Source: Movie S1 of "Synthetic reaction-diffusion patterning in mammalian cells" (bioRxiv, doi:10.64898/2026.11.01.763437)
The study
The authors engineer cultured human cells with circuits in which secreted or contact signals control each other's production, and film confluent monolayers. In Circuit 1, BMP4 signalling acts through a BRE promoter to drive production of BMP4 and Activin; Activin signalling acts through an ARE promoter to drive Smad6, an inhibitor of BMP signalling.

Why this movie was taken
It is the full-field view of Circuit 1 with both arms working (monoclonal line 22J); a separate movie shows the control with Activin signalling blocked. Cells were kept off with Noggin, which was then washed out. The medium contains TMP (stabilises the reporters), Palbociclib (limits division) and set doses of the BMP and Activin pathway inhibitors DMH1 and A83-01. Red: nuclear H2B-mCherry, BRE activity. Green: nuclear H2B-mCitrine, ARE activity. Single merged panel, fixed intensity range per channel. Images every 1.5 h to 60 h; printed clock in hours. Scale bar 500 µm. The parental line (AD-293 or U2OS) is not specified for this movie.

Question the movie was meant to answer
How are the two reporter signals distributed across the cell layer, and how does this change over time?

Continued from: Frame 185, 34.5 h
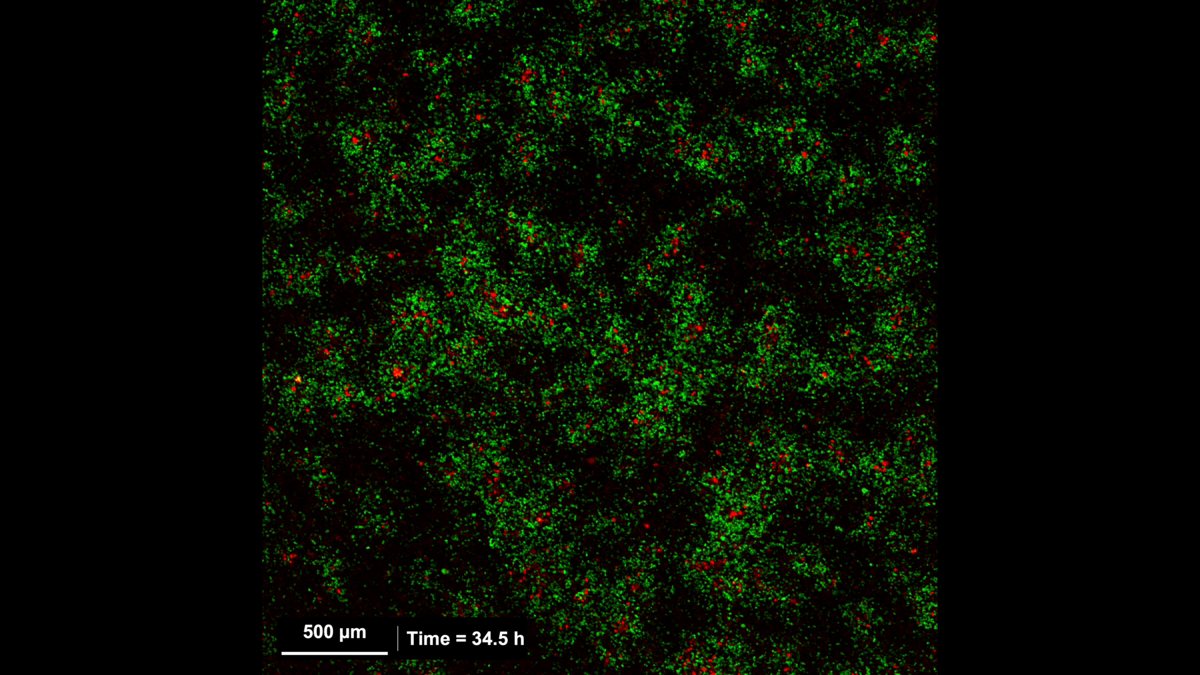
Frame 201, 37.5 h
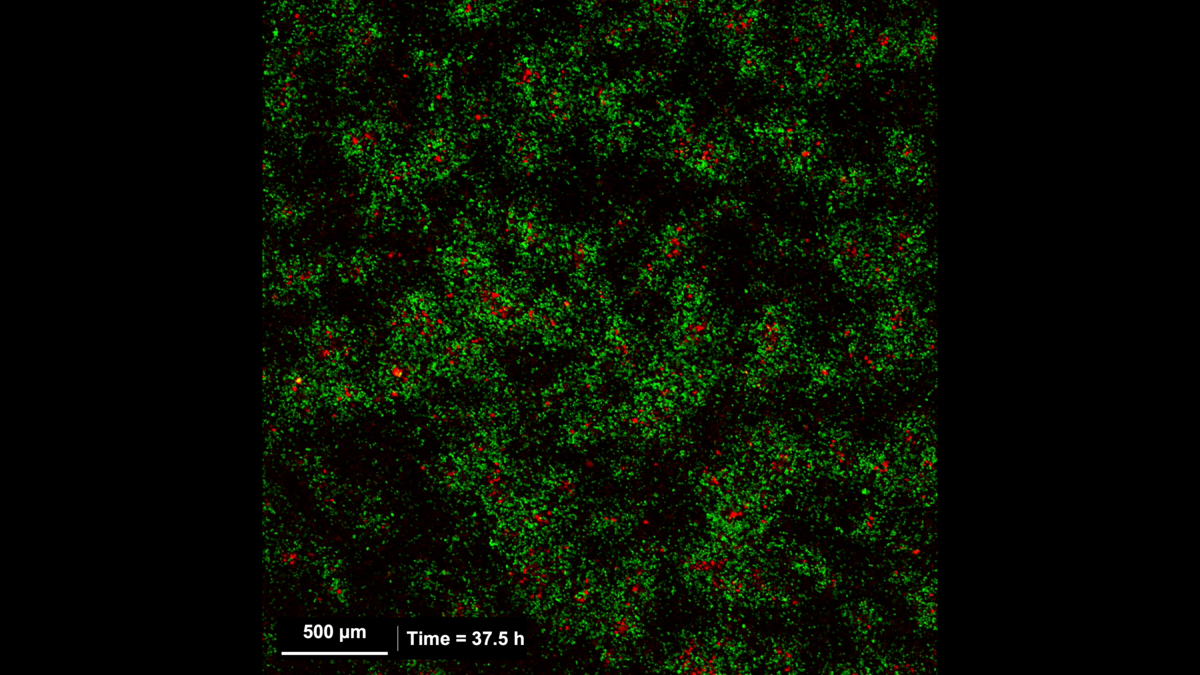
The circuit's Activin response is now widening around existing producers while BMP activity stays in compact cores. Across both imaging steps, faint ARE nuclei fill in between neighbouring patches in the centre and lower half of the layer, joining some into broader, irregular bands. The largest gaps stay sparse. The thinning between patches at 18-28.5 h has therefore partly reversed here, probably because Activin from several cores adds up in the shared spaces, although slow reporter accumulation or a small focus change could contribute.

BRE cores hold their positions with only small gains, for instance in the compact group right of centre. They do not expand into the newly ARE-positive areas. That fits Activin acting farther than BMP4 feedback, with Smad6 restraining the surrounding cells, but DMH1 or short BMP4 range remain alternatives.

The lower-left BRE group gains signal, and a visible ARE patch is now forming around it: ARE within about 150 µm has tripled since 31.5 h, although it is still below the average of the layer. A group that became BMP-active first and then acquired Activin-responsive neighbours is what the producer model predicts.

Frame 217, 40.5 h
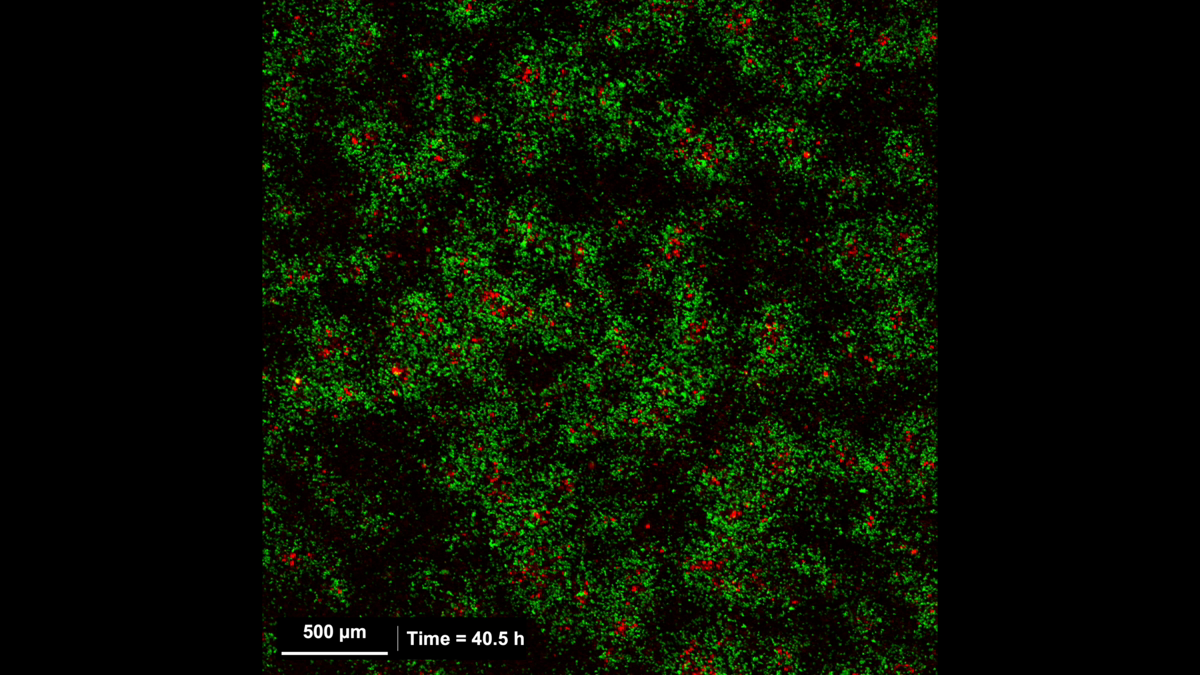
The circuit's Activin response keeps widening. Across both imaging steps ARE reporting rises by about 13% over the layer, and proportionally most in the sparse stretches, where it gains nearly a quarter, so the bands broaden while the largest gaps remain visible. A few places go the other way: the central gap darkens further, and an ARE patch with few bright BRE cells near the upper right edge thins, again suggesting that patches need nearby producers.

BMP activity grows inside and around the established cores, including the elongated group near the centre. About four fifths of the newly bright BRE nuclei lie within 50 µm of one already on, far more than chance, as expected if BMP4 recruits close neighbours. Part of the weak BRE-channel signal in ARE-poor gaps is a diffuse haze that rises everywhere, so it cannot be read as weak BMP responses there.

The lower-left BRE group brightens and its ARE surround grows by half over this interval, nearing the average of the layer. Recruitment of Activin-responsive neighbours by this late-starting group is now clear.

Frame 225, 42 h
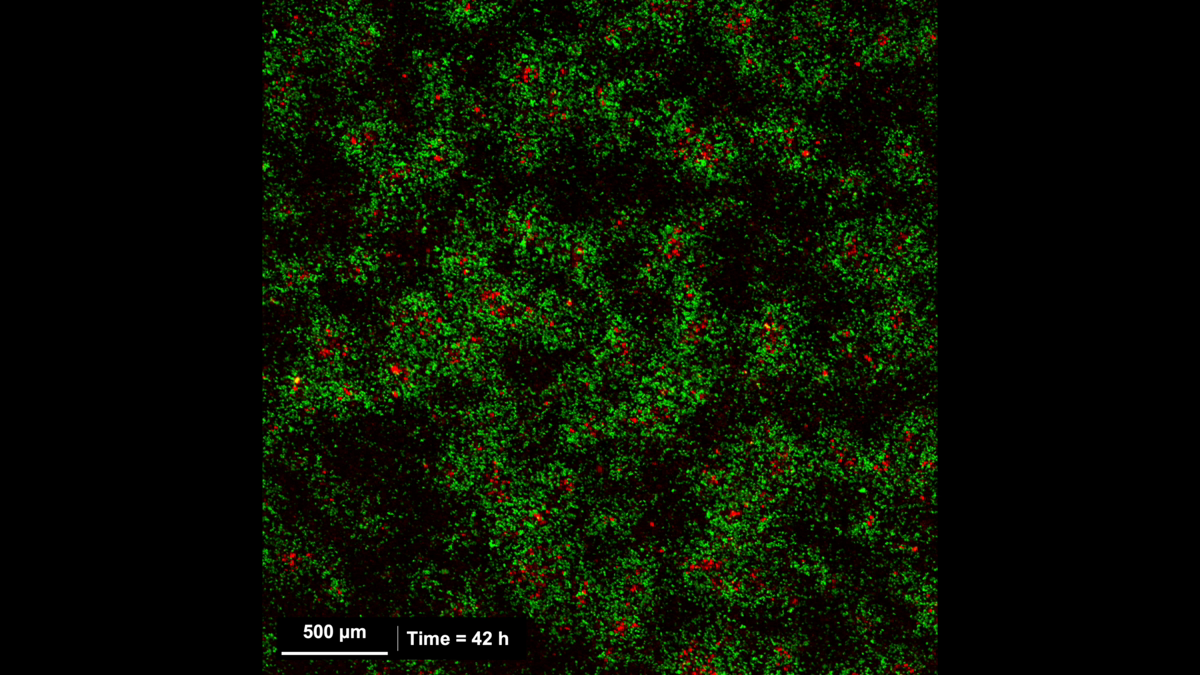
The circuit's pattern stays in place through this single 1.5 h step while both reporters creep upward. ARE reporting rises about 5%, proportionally most in the sparse gaps, although the central gap still darkens. BRE signal rises a little more, but the count of bright BRE nuclei hardly changes, and the few newly bright ones all lie close to cells already on. Some of this could be stabilised reporter still accumulating under steady signalling.

The elongated core near the centre holds its earlier gain. The BMP loop is therefore slowly filling in existing cores rather than founding new ones, which fits BMP4 acting at short range, with Smad6 or DMH1 limiting spread.

An isolated BRE-bright object in the upper left shrinks and shifts by roughly 45 µm, while the grouped cores barely move. It is probably a loosely attached or dying cell, so its dimming need not mean that BMP feedback failed. The ARE surround of the lower-left BRE group thickens again and is approaching the average of the layer.

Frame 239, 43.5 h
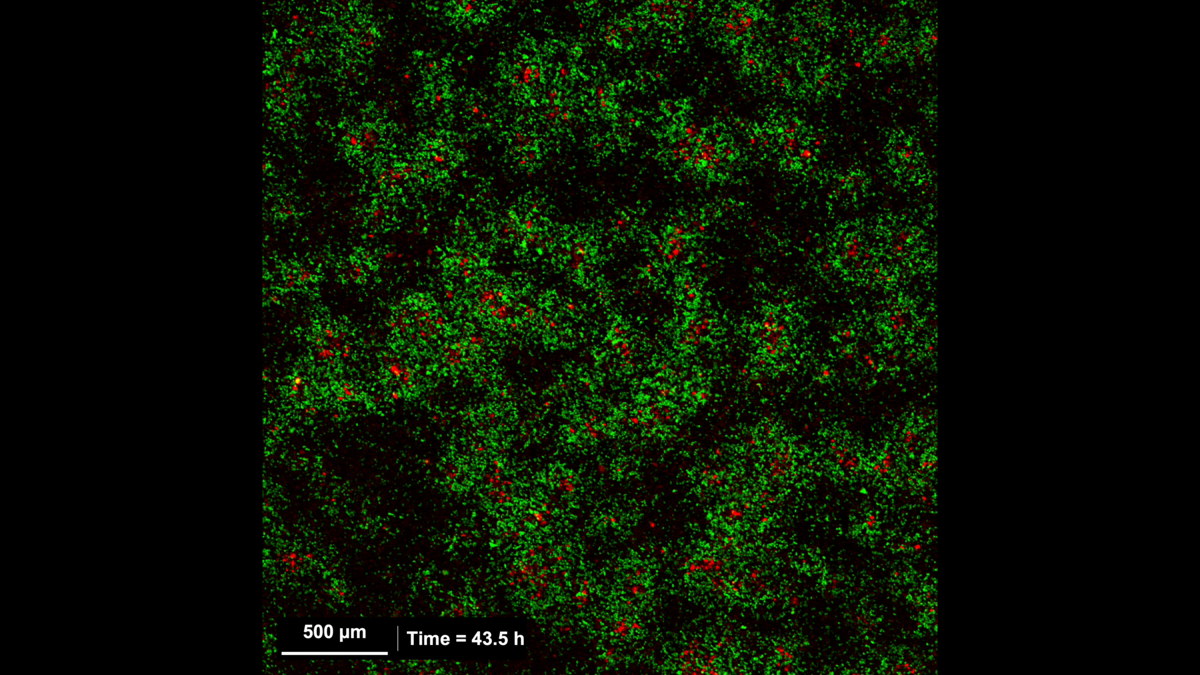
The circuit keeps its layout for another step while the Activin response fills the sparser stretches faster than the patches. ARE signal gains about 12% in the gaps but only about 2% in the dense patches, so the patches may be nearing a ceiling while ligand or reporter still accumulates between them. BRE gains slightly, again mostly beside nuclei already on, and the elongated core near the centre is steady. The lower-left BRE group now has an ARE surround about as strong as the average of the layer.

The central gap, roughly 200-300 µm wide, is the exception. It stays ARE-poor although ARE-active cells and several BRE cores surround it, but its long decline stops in this step. It held a good number of ARE nuclei at 24 h and nuclei barely move, so it is probably not empty of cells; those cells have lost their Activin response. Activin may fall below threshold over this short distance, or these cells may respond poorly to it. If Smad6 is low here, that alone does not start a new core, perhaps because BMP4 is too scarce or DMH1 holds the loop down.

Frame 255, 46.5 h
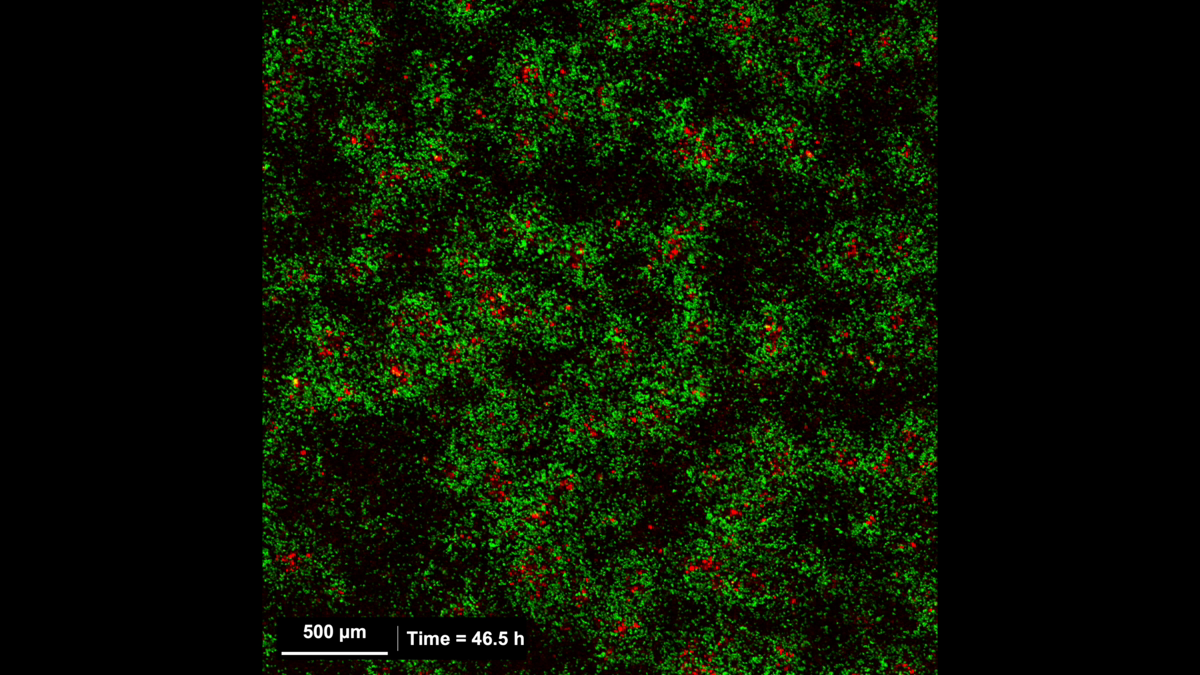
The circuit's cores stay in place, but the Activin response between them keeps growing. Over two imaging steps ARE reporting rises about 8% overall: dense patches hardly change, while the sparse stretches gain about a quarter. Because these stretches lost ARE signal at 18-28.5 h, their later rise is unlikely to be stabilised reporter piling up under constant signalling. Activin reaching them has probably increased, perhaps as many producers add ligand to the shared medium.

BRE gains about 8%, with most newly bright nuclei close to existing ones. The strongest cores lie mostly 180-290 µm from their nearest neighbour, irregularly. In a synthetic Nodal-Lefty circuit, such irregular patterns depended on the starting state, unlike regularly spaced Turing patterns [PMC6303393]; this layer may behave similarly.

An isolated BRE nucleus in the left-hand ARE-poor gap, visible by 45 h, brightens strongly and in place by 46.5 h. A new BMP response where Smad6 is low is more likely than a cell moving in. The lower-left BRE group now has an ARE surround stronger than the average of the layer, while the central gap remains open.

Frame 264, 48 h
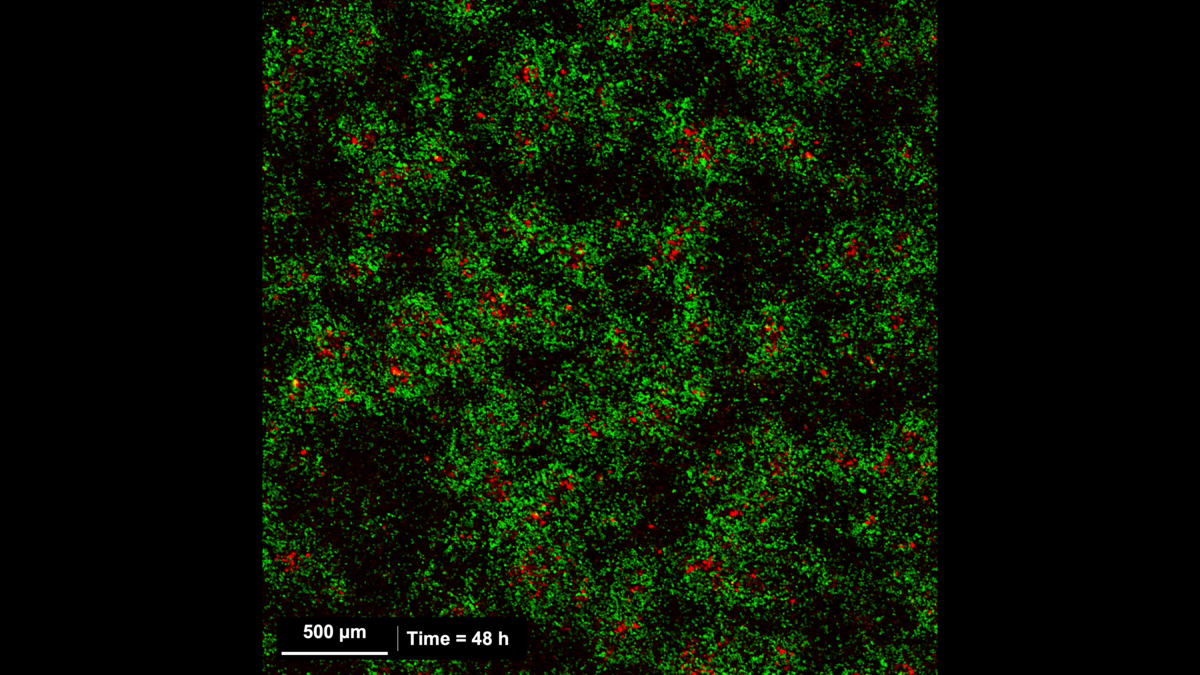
The circuit changes little in this one step: the BMP-active cores and Activin-responsive bands stay where they were, and total signal rises only 1-3%. The small gain is again uneven, close to nothing in the dense patches and about 9% in the ARE-poor gaps, which continues the slow filling seen since 40.5 h. The dense patches may be near a balance between reporter synthesis and loss; the gaps are not.

The isolated BRE-bright nucleus in the left-hand gap persists and brightens slightly, so it was not a one-frame fluctuation. It has no clearly bright BRE neighbours yet, but ARE around it rises by about a tenth, faster than in the layer as a whole. It may be starting to recruit Activin responders, although the gaps are filling generally and one step is a short test. BMP activity does not enter the central gap, so low ARE, and presumably low Smad6, is not by itself enough to start a new core.

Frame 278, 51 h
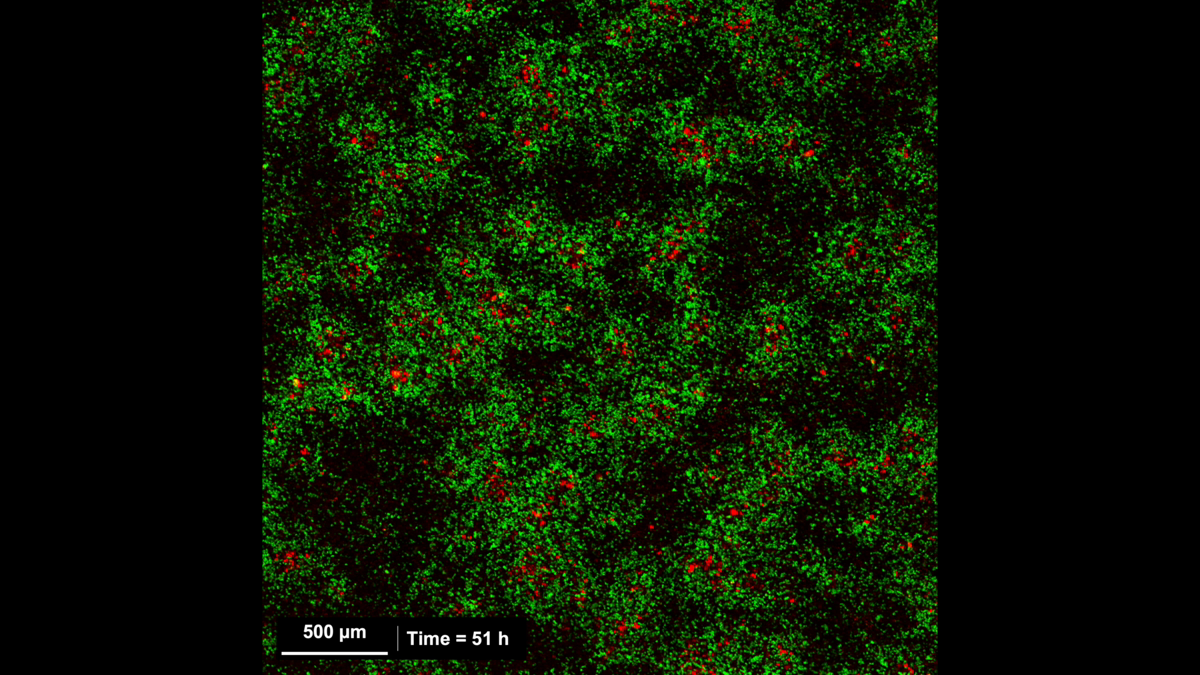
The circuit is extending an old neighbourhood rather than only holding its mosaic. In the upper-left ARE patch, BRE nuclei below the main core brighten and multiply, and BRE signal there rises by more than half over two imaging steps. A second group is forming about 250 µm from the first. BMP4 feedback can therefore still grow inside an Activin-rich area, so any Smad6 there does not block BMP responses in every cell.

Over the whole layer both reporters rise about 8-9%. ARE barely gains in the dense patches but increases by more than a quarter in the gaps, where faint ARE nuclei are now scattered widely without closing them. Most newly bright BRE nuclei lie within 50 µm of existing ones.

The isolated BRE nucleus in the left-hand gap now has one or two weaker BRE neighbours, and ARE around it has risen by nearly a quarter, well above the layer-wide gain. Even a single bright producer may thus begin to recruit its surroundings. The lone BRE nucleus in the lower-central gap has not, so lone producers differ, perhaps in output or in their neighbours' sensitivity.

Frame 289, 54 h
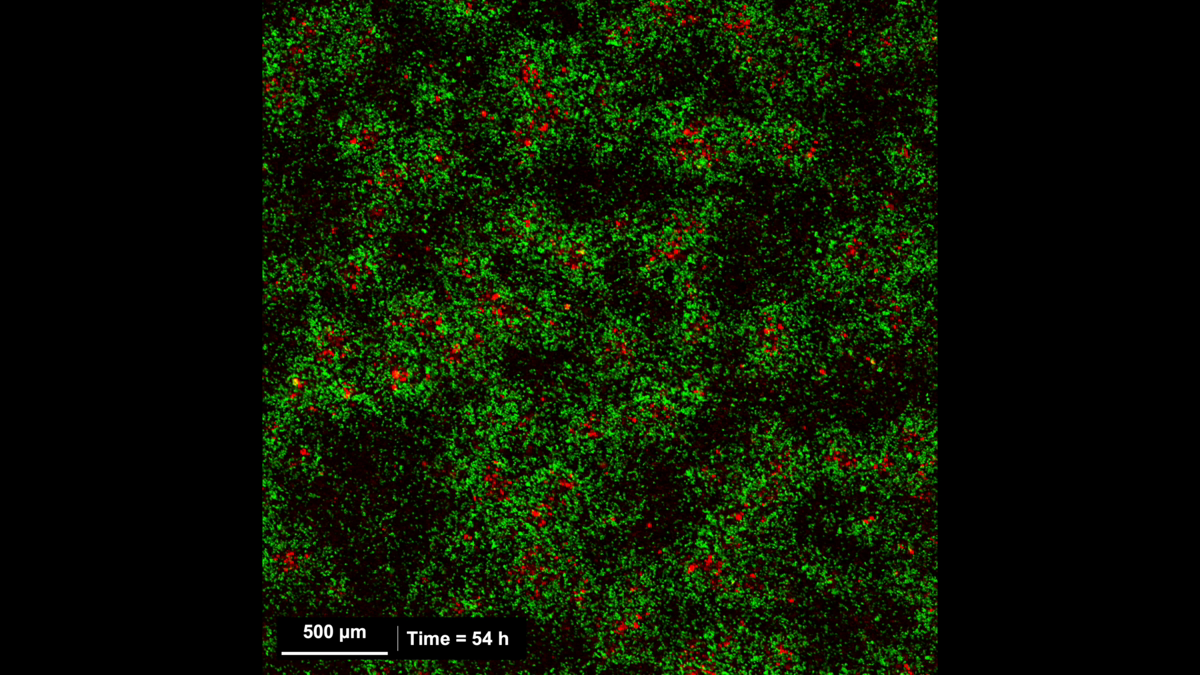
The circuit's new BRE group in the upper-left patch grows quickly: its signal rises by another half in two imaging steps and approaches that of the main core above it, so it is a developing core and not a focus effect. Self-activation is evidently still able to win locally within an Activin-responsive area.

Elsewhere the layer changes slowly. BRE rises about 5%, with new bright nuclei mostly beside old ones. ARE is nearly unchanged overall, but that average hides a slight fall in the dense patches and a gain of about 13% in the gaps, including a first small rise in the central gap. Contrast between patches and gaps is therefore falling, probably because shared Activin in the medium is rising while the patches have levelled off.

A few of the brightest BRE nuclei, including one at the edge of an upper-right core, become smaller or dimmer while their groups persist; loss of those cells, movement or focus is more likely than coordinated shutdown. The lone BRE nucleus in the lower-central gap keeps its brightness without BRE-positive neighbours or a dense ARE patch.

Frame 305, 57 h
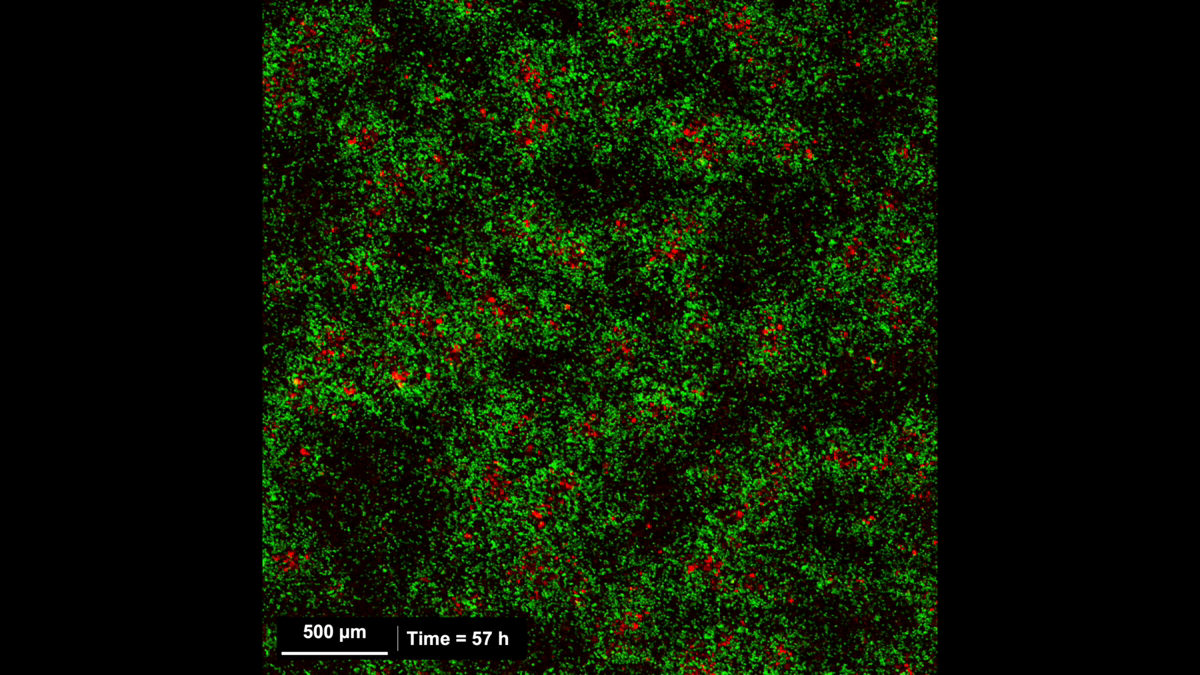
The circuit's BMP-active cores continue to fill in and its Activin response continues to spread into the gaps. Over two imaging steps both reporters rise about 5%. The dense ARE patches do not change, whereas the gaps gain about a fifth, and the central gap also gains a little. The sites are stable, but the levels are not in balance.

Almost 80 BRE nuclei become newly bright, about four fifths of them within 50 µm of existing ones, as expected if neighbouring producers share BMP4. The second upper-left group is now nearly as strong as the core above it, and a few nuclei brighten in the compact core right of centre and near the right edge. Growth stays clustered, so Smad6, DMH1 or short BMP4 range still keeps BRE from covering the layer.

The lone BRE nucleus in the lower-central gap dips only slightly and remains bright. It has kept much the same signal since 39 h without recruiting BRE neighbours, so it may stay on without much help from feedback, or simply hold stabilised H2B-mCherry made earlier.

